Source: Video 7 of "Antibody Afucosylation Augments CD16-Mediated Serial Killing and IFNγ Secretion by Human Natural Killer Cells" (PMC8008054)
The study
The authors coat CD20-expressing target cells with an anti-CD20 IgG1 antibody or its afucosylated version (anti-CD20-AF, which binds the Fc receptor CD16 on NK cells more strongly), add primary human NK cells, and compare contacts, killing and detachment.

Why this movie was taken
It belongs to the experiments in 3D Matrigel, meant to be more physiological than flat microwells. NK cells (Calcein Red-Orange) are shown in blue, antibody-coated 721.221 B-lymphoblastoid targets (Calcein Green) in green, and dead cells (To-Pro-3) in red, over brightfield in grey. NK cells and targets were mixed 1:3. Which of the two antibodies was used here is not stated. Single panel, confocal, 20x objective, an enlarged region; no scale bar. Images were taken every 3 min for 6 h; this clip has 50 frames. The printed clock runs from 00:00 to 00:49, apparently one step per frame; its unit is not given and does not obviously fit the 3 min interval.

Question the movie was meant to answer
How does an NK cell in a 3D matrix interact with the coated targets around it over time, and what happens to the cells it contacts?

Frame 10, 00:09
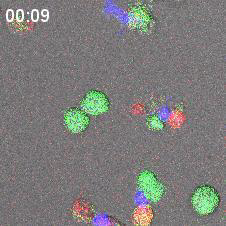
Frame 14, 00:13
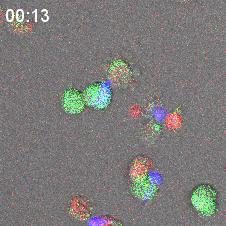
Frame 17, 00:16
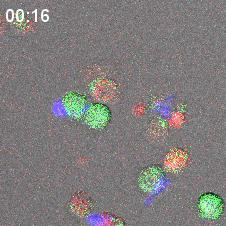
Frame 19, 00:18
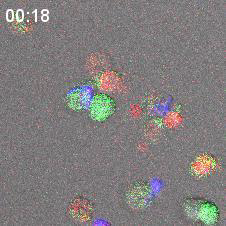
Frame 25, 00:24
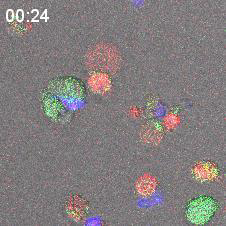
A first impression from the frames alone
A small, faint To-Pro-3-positive body crosses the whole field at NK-cell crawling pace with no visible calcein signal. Seen: a faint To-Pro-3-positive spot appears near one side in frame 16, has moved by several of its own diameters in frame 17, and lies progressively further along in frames 19, 20, 22 and 23, close to the far edge. Dead bodies nearby barely move over the same steps, so stage drift or bulk gel flow does not explain it. Its fastest step is similar to that of the searching NK cell in frames 2-3. The notes do not mention it. Established: To-Pro-3-positive cells are permeabilised and should not migrate. Inference: an unlabelled or poorly labelled leukocyte may be carrying dead-cell DNA or fragments, or a motile cell may have taken up To-Pro-3 material. Less exotic options are free debris in a fluid channel, channel crosstalk from a dim or out-of-plane NK cell, or separate spots mistaken for one.

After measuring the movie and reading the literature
A dead-stained speck travels across the gel
In a gel where immune cells kill targets, one small speck carrying a dead-cell dye but no visible live-cell dye travels almost straight across the view at the pace of a crawling immune cell; what moves it cannot be told from the movie.

What moves this speck was not tested: no carrier cell is visible in any of its 8 frames, and the raw z-stacks, membrane dye or flow tracer that would decide are not available. What is seen is firm but rests on one body.

Killed B-cell targets usually become To-Pro-3-positive corpses that stay where they fall. Here a much smaller To-Pro-3-positive body appears at the lower left in frame 16 and is present in 8 of 8 frames to 23, when it nears the right edge. Its red signal is 9-18 robust SD above background; green and blue stay near background. Labelled NK cells are strongly blue with slightly negative red, so this is not a dim NK cell bleeding into red. It runs 206 px net over 211 px, with steps falling from 71 to 12 px and then 27. Four corpses in place mostly wander 1-7 px per step. One searching NK cell makes steps of 68, 44 and 23 px with the same straightness. With inferred scale and timing, the body is about 4-5 um wide and averages 4.5 um/min, inside the published range for NK cells in collagen. A detector over all frames finds few comparable spots.

Looser examples occur in 2 of 3 other Matrigel movies. Video 6 has a larger, brighter body with some blue excess over four frames. Video 8 has a faint one that travels, is lost for two frames, then nearly stops. Video 9, a very small field, showed none. Microwell movies were only sampled.

I lean to a shed, DNA-bearing piece of a dead cell carried by an unseen motile cell (about 40%). Free drift in soft gel is almost as likely (about 35%): an orange corpse moved right 14-21 px per step in steps 16-19, ending clear of any labelled cell, and once nearly parallel to the speck. Against drift, a corpse about 18 px from the track stayed still, and the speck went on after the orange body stopped. Brightfield cannot settle it, because motile NK cells also showed little contrast. A self-moving, dye-permeable leukocyte remains open at about 12-13%.

The source paper uses To-Pro-3 only to score death; the passages read, Fig. 3 and the video legends do not mention moving dead material. Migrating dead-cell fragments are described in germinal centres (abstract passage only), so this is a new case of a known kind. Practical inference: a To-Pro-3 spot in such gels may come from a death elsewhere.

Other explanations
1. Free debris drifting in a soft or fluid pocket of 1:4-diluted Matrigel, about 35%. For: orange corpse shifts right 14-21 px per step in steps 16-19; the spot decelerates from frame 16 to 22; Video 8's spot nearly stops; a dim bluish fragment also leaves the central cluster in frames 24-28, which fits drift as well as crawling. Against: static dead blob about 18 px from the track; the spot continues after the orange body stops; re-acceleration.
2. A self-moving dye-permeable cell or fragment (dying NK cell or other leukocyte), about 13%. For: Video 6's mover is nearer a small cell in size, with some blue excess. Against: the main spot is smaller than an NK cell and faint, with no blue excess; no body or active shape change seen.
3. An intact leukocyte that took up stained debris, about 7%: no phagocyte marker, not separable from the leading inference.
4. NK crosstalk, about 1%: excluded by colour.
5. Unrelated spots or noise, about 3%: eight consecutive frames, few comparable blobs. Weakest link is the 71 px step from 16 to 17.
6. Stage or gel drift, <1%: four corpses stay in place.

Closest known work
Nearest, opened: PMC7614509 (only an abstract passage returned): tingible body macrophages "chase and capture migrating dead cell fragments" in germinal centres. Same: dead-cell fragments described as migrating among lymphocytes. Differs: lymph node follicle, macrophages, no NK cells or gel; how the fragments move was not readable. What is left as new: one such body (and two looser examples) in an NK-target Matrigel assay, where To-Pro-3 is read as death in place.
PMC6650390 (opened, passages): NK cells in 3D collagen, mean 3.2 +/- 1.7 um/min, range of cell means 0.3-9.4. The spot's mean, about 4.5 um/min, lies inside; differs: labelled NK cells, no debris tracks.
PMC8410835 (opened, passages; abstract): reversible sublethal perforin pores in target cells; differs: no migrating dye-positive body in passages read.
PMC13105093 (not opened): neutrophil cytoplasts; lead for rival 2 only.
PMC4490561 (not opened): apoptotic monocytes shedding bodies; a source of fragments, not transport.

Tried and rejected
Calcein crosstalk: rejected by channel values. Chance linking of noise: made unlikely by the all-frame detector. Stage or bulk drift: rejected with four static corpses. Duplicate or spliced frames: none. Aligned averaging to reveal a carrier: nothing seen, but the NK positive control also failed to give clear contrast, so this null does not count. Nearest-neighbour links of merging or vanishing red blobs (>30 px) were judged false and ignored. Local flow could not be rejected because of the orange corpse. The Video 6 mover as an exact repeat: not kept, because of its size and blue excess.

